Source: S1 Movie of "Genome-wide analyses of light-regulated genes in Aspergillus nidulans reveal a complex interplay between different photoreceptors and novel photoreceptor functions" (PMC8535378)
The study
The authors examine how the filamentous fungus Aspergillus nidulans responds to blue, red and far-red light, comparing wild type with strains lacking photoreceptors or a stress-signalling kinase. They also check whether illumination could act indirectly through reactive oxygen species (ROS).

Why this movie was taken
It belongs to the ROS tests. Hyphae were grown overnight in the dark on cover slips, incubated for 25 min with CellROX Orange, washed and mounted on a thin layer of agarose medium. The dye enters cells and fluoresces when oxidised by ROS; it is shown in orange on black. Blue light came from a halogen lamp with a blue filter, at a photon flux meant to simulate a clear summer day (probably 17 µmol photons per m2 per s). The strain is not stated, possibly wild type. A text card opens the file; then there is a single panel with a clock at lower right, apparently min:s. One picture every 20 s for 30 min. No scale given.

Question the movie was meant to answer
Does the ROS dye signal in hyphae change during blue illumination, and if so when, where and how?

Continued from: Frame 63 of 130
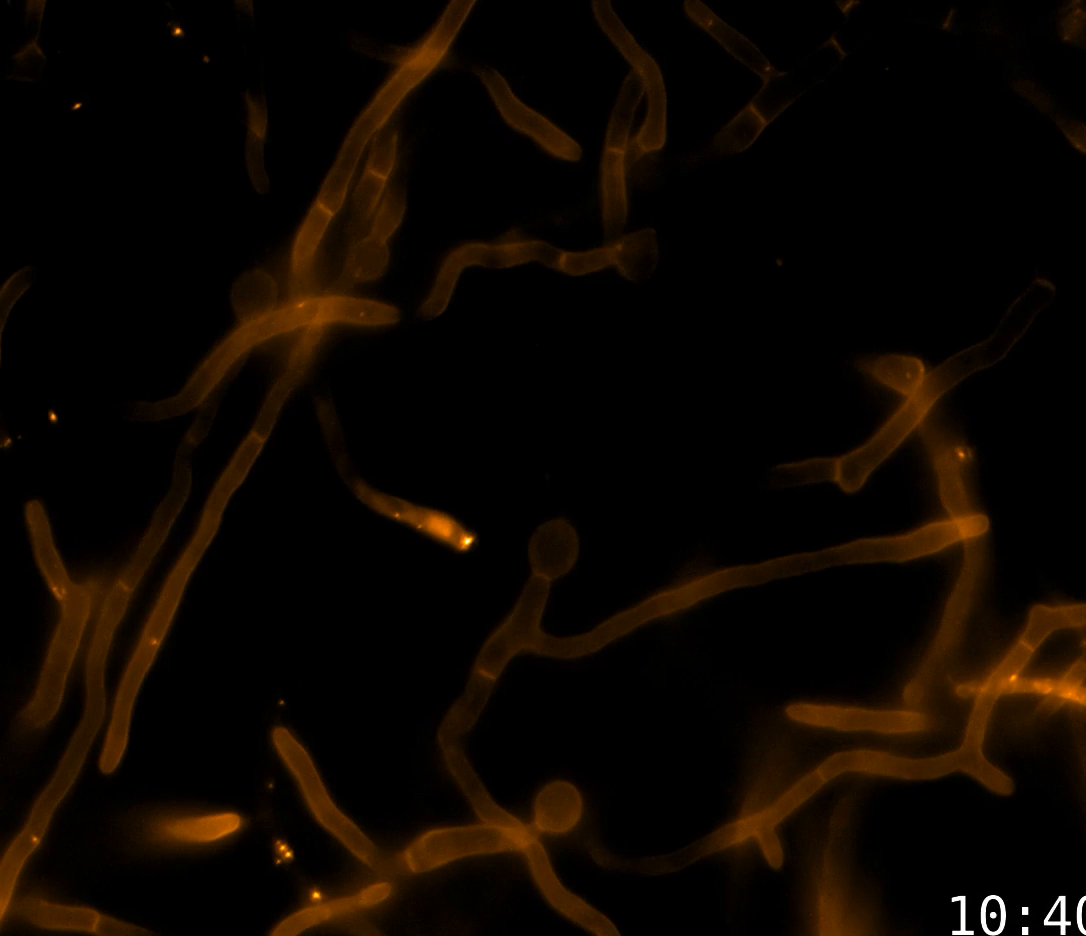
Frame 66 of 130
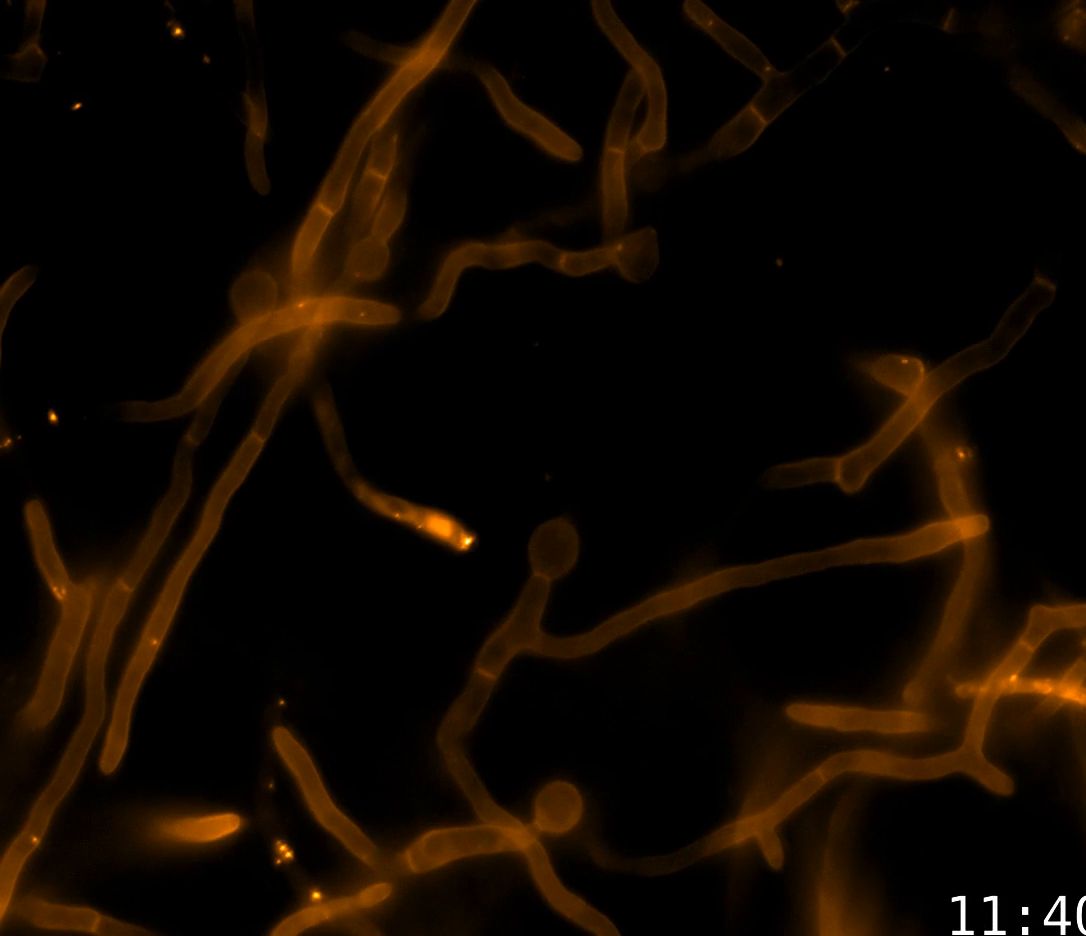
The hyphae go on accumulating oxidised CellROX through 11:40, but more slowly: the gain per step falls over the last 40 s to about half its earlier size, with no actual decline. The tube behind the brightest tip now fills back toward the germination clump, the spore bodies there brighten, and blurred tubes near the upper hyphae emerge, probably cells at another depth joining the same response. Old spore bodies, mature segments and free ends all respond, which favours a source present in many parts of the mycelium, such as mitochondria or flavins, over one confined to growing tips.

The response is not universal, however. Several hyphae seen clearly in transmitted light remain dark, including the thin tube running up from the upper spore body, although the spore itself is labelled; the narrow branch at the right is bright up to a septum and almost dark beyond it. Those tubes may be empty, dead, poorly loaded with dye or outside the fluorescence focus.

Specks outside the labelled tubes also become clearer. Dye on debris may be oxidising directly in the light, and the same chemistry could add to the hyphal signal.

The labelled tubes keep their outlines and septa, with no visible rupture. No free end clearly advances in this minute, but slow growth could escape notice.

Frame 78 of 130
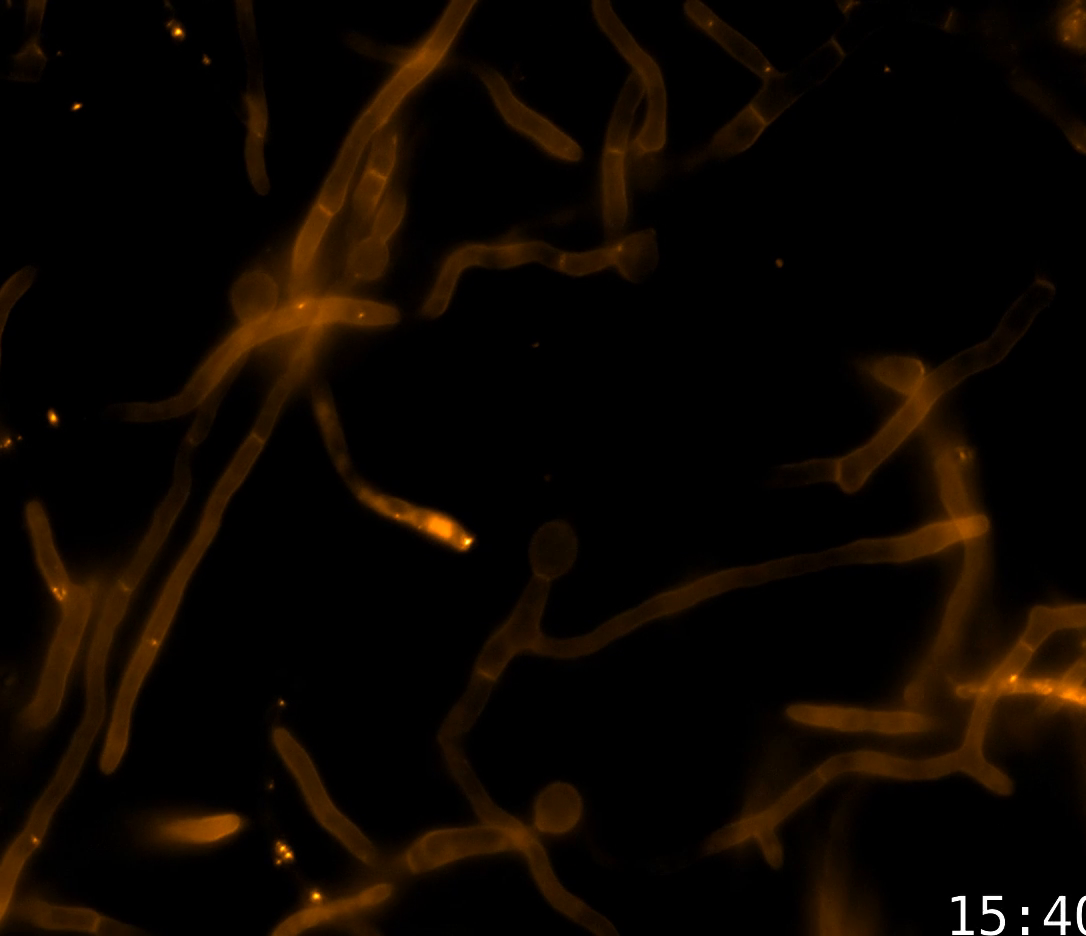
The hyphae have passed their maximum and are now losing oxidised CellROX signal, so the rise is transient in this field. The signal runs along a broad plateau from about 11:40 to 14:00, broken by a small dip in every hypha at 12:40 to 13:00 that recovers at 13:20 and is probably a change in illumination or focus. It then declines steadily to 15:40, though still well above its level at 7:00.

The compartments are not exactly in step. Hyphae around the lower spore body and the branch junction peak near 11:40 and are already fading while the germination clump and the upper hyphae still rise, peaking near 13:40 to 14:00. No sharp front links them. Faster chemistry under a stronger local light dose could advance both rise and fall in the lower group; focus or real differences between cells remain possible. The thin tube by the lower spore body nearly vanishes, and the upper spore body dims until its rim stands out, while septa remain visible.

Antioxidant enzymes may be slowing new oxidation, but that alone should give a plateau, because oxidised dye is not readily reduced. A fall probably needs bleaching, export or breakdown of dye as well. The brightest tip and several specks are clipped at the display ceiling, so their apparent persistence does not argue against bleaching or a weaker lamp. The tip may still be a compartment that cannot clear its dye.

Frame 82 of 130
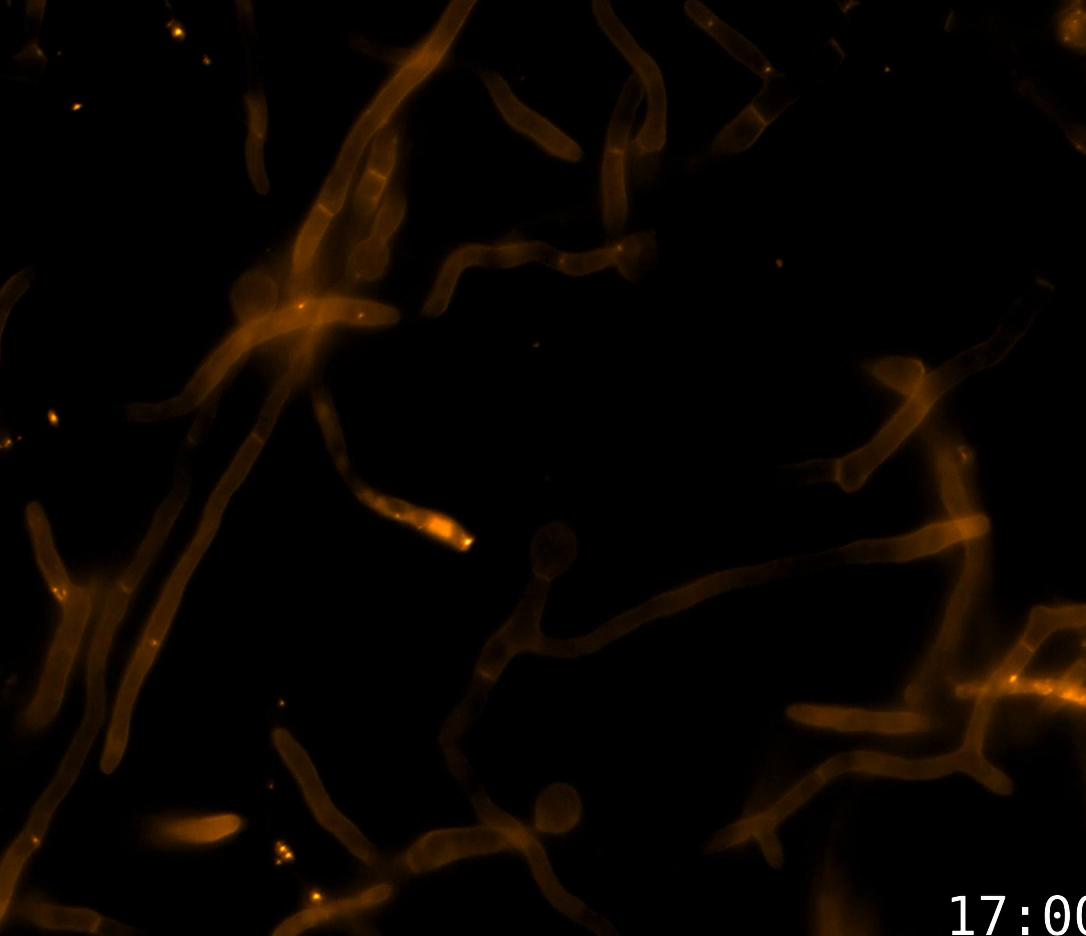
The hyphae keep losing oxidised CellROX signal through 17:00, a little at each step with no pause, so the fall is sustained. The dimmest compartments are the first to approach the display floor: the middle of the long hypha fades to a faint trace, while its wider free end stays visible. This supports a decline crossing the detection limit, not a front moving along the tube.

The lumen drops out before the edges and septa. The narrow branch at the right is mostly margins again, and near the top a septum outlasts its tube. Dye at membrane or wall is probably held longer, while cytoplasmic dye is exported, degraded or bleached; a stronger starting edge signal could look the same.

The granular hypha at the right edge loses about as much signal in absolute terms as ordinary tubes, but it starts higher and so stays conspicuous. The brightest tip dims around its clipped core. Their uneven contents suggest, without proving it, damaged compartments with bound dye. No free end visibly advances, so growth here is slow or paused.

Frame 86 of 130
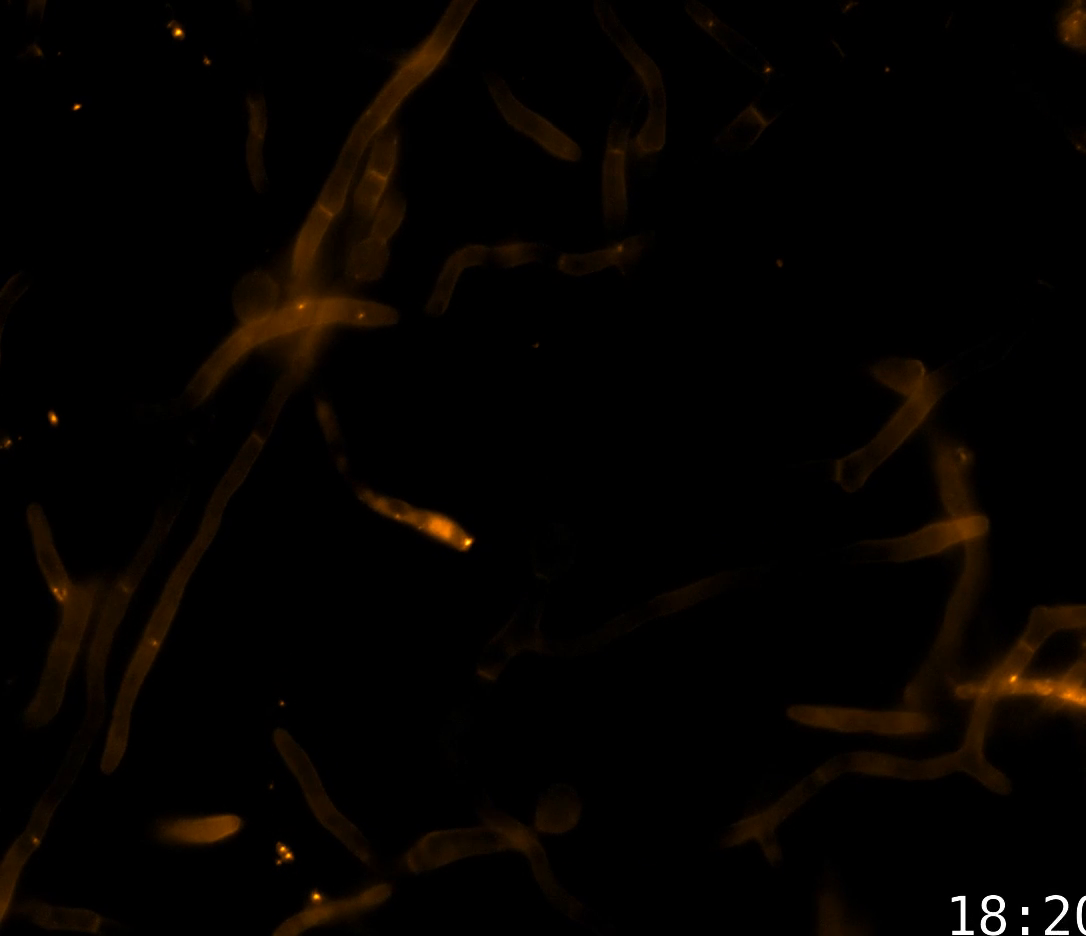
The hyphae are still losing oxidised CellROX signal through 18:20, and the dimmest parts have fallen back to roughly their state of about 9:00. The long hypha is broken again in its middle, the upper spore body is nearly gone, and the tube behind the brightest tip is back to patches. Within neighbouring hyphae the last parts to appear are the first to vanish, as a decline crossing the detection limit would give; between regions this fails, because the clump and upper hyphae were later both to appear and to fade. The fall has been slower than the rise.

Much of the change comes in the two steps from 17:40 to 18:20, when bright and dim hyphae lose similar amounts. That probably includes a general drop in display level or illumination, which would erase faint compartments first without any sudden event in the cells.

Some losses stop sharply at septa: the bent hypha near the top now shows a dark stretch against a still-labelled segment, and the tube below the branch junction ends at its cross-wall. Neighbouring compartments probably keep different amounts of dye, because pores are plugged or dye is bound; depth alone would give softer edges. An isolated septum near the top has also almost faded, so septal dye is not permanent.

The granular hypha, the brightest tip and the specks also dim, but remain conspicuous because they began bright. Bleaching and dye export remain unseparated from falling ROS.

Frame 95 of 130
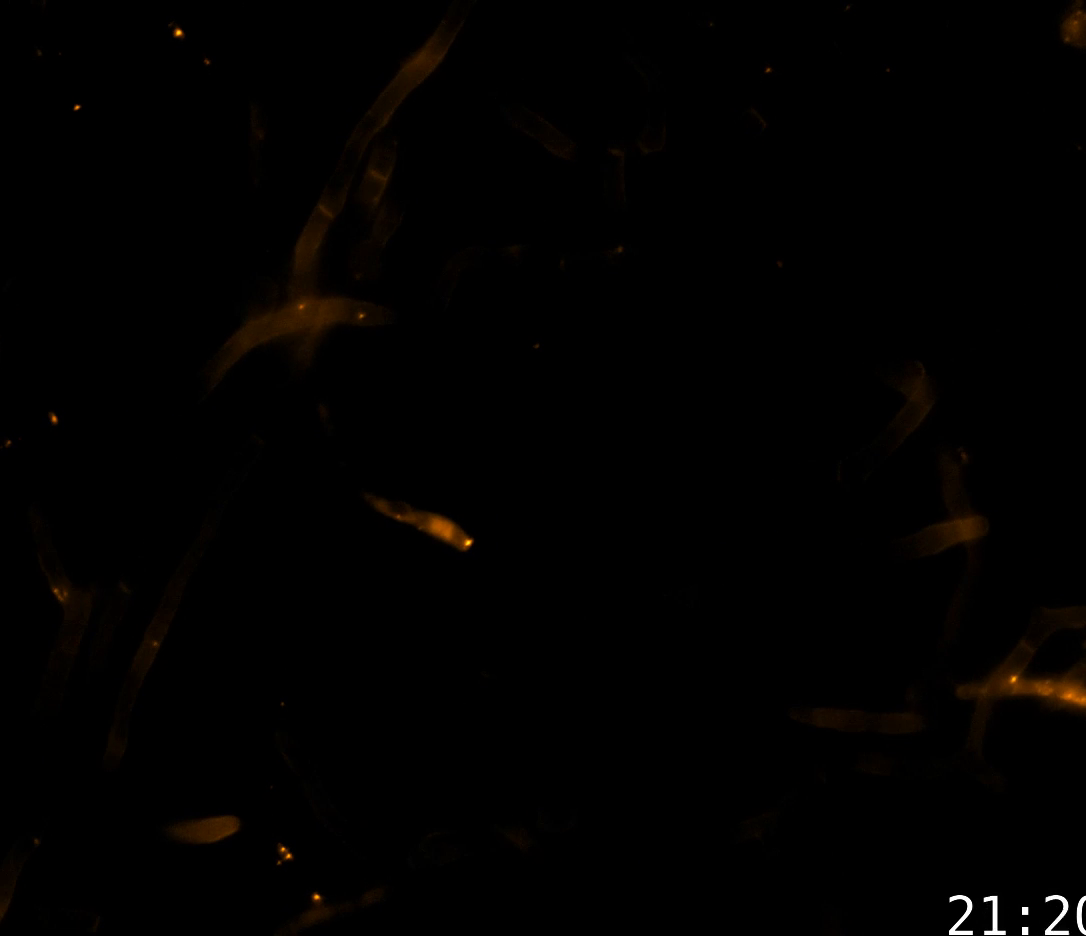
The hyphae have now lost most of their oxidised CellROX, returning to a patchy state near that of 8:00 to 8:20. Loss is gradual to 20:40, then steeper, with more than a third of the remaining signal going in the single step from 21:00 to 21:20. That step takes a similar amount from bright hyphae, dim hyphae and isolated specks across the field. A shift in display level, illumination or focus therefore explains it better than a sudden change in ROS handling, and dim compartments vanish because they had least to lose.

Cytoplasmic signal goes first: near the top, tubes are reduced to margins and a septum, while small spots persist inside the clump's short hypha and the long hypha. Those spots probably hold bound or organelle-trapped dye. In the bent hypha both neighbouring segments have nearly vanished, so the contrast across the septum was a difference in level or timing, not lasting retention.

The brightest tip and granular hypha still stand out, although both are dimmer. Falling ROS alone cannot erase oxidised dye, so bleaching, export or breakdown must contribute; a finite dye pool oxidised and then lost could produce this transient even if ROS stayed high. No free end visibly advances.

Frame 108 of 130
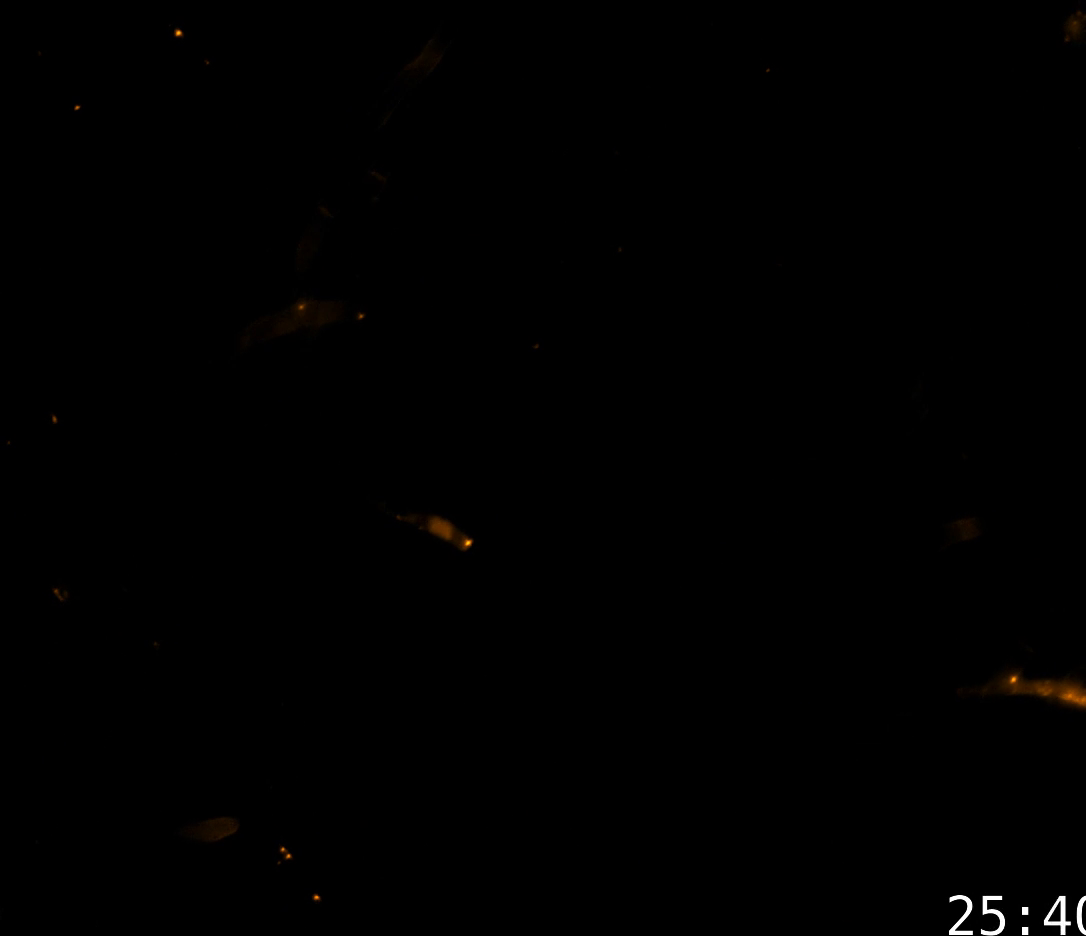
The hyphae have now lost nearly all visible oxidised CellROX: outside the two unusually bright hyphae, the remaining signal at 25:40 is about what it was at 7:00. The loss is uneven, with little change from 22:40 to 23:20 and then a clear drop across separate hyphae by 24:20. Falling ROS alone would not undo the oxidation of a dye that is not readily reduced, so bleaching, export or breakdown must contribute.

The brightest tip is fading too: the tube behind it is almost gone, leaving a dimmer oval body and the small spot at its end. The granular hypha loses its side branches and tapered end. Several specks outside labelled tubes also weaken or vanish; cellular clearance cannot explain the loss from debris, so bleaching or a change in the lamp or display probably affects the whole field.

Faint septa and spots outlast the cytoplasm, consistent with tightly bound dye. With so little dye signal left, the darkness does not show that ROS has returned to normal.

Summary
*A. nidulans* hyphae make ROS through respiration, oxidases and possibly light-excited flavins, and antioxidant enzymes restrain it. CellROX adds a dye pool that ROS oxidise and that cells or light can then remove. In this dark-grown mycelium almost no oxidised dye was visible at 0:00. A spot at one free end rose from 0:20, tubes followed from about 5:00, and the signal then climbed along whole tubes, spore bodies and free ends of separate hyphae, without a sharp front. It slowed near 11:40, held a broad plateau with its maximum at 13:40–14:00, was falling by 15:40, and was back to about its 7:00 level at 25:40. By 33:00 only the granular hypha, the apical spot and specks remained. Hyphae around the lower spore body led the germination clump by about a minute on the rise and peaked about two minutes earlier. Several hyphae visible in transmitted light never lit. The cytoplasm faded before septa and small spots, partly because these began brighter. Oxidation probably outpaced dye loss at first, and loss then dominated as ROS production, usable dye or both declined.

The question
The dye signal does change: a single transient starts from almost nothing (0:00, frame 31), becomes visible in tubes from about 5:00 (frame 46), peaks at 13:40–14:00 (frames 72–73), falls by 17:00 (frame 82) and is almost gone by 25:40 (frame 108). It involves the cytoplasm of most in-focus hyphae, with margins and septa often visible first and last. The movie answers the question partly. It shows when and where the signal changes, but not that blue light raised ROS or that ROS later fell. There is no dark or cell-free control and the moment of light onset is not shown. Specks outside labelled tubes also brightened and faded, so direct photo-oxidation and bleaching of the dye may contribute strongly. Some steps, such as 21:00–21:20, were nearly equal across the whole field, pointing to the display, lamp or focus. In a related fungus, *Alternaria*, light raises phosphorylated HogA within 5 min and it weakens by 15 min (PMC6456751), so a brief stress response is plausible, but nothing here reports SakA.

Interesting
1. Free ends did not advance: none of nine moved outward from 10:40 to 17:00, and those in focus still match their transmitted-light outlines. At about 1 µm per min, usual for *A. nidulans* at 30 °C (PMC5880334), they should have gained several micrometres. I am fairly sure of the pause, but not of its cause: light, dye, mounting or temperature. Time-lapse with and without dye and light would separate these, and a *sakA* deletion would test stress signalling.

2. One free end and a granular hypha were bright first and stayed bright longest; the apical spot preceded tube signal by about five minutes. They are probably damaged compartments, perhaps sealed by Woronin bodies, though early apical ROS is possible; confidence is moderate to low. A viability dye and a tagged Woronin-body protein would test this. The same viability dye would show whether the hyphae that never lit were dead or merely unloaded.

3. Small spots within some hyphal outlines hardly moved between 10:40 and 17:00, and several outlasted the cytoplasm. They could be dye bound to stationary organelles, wall deposits or attached debris. Their persistence is clear but their identity is not. Tagged mitochondria, peroxisomes and Woronin bodies, with a reversible sensor such as HyPer or roGFP, would test whether they mark local oxidation.

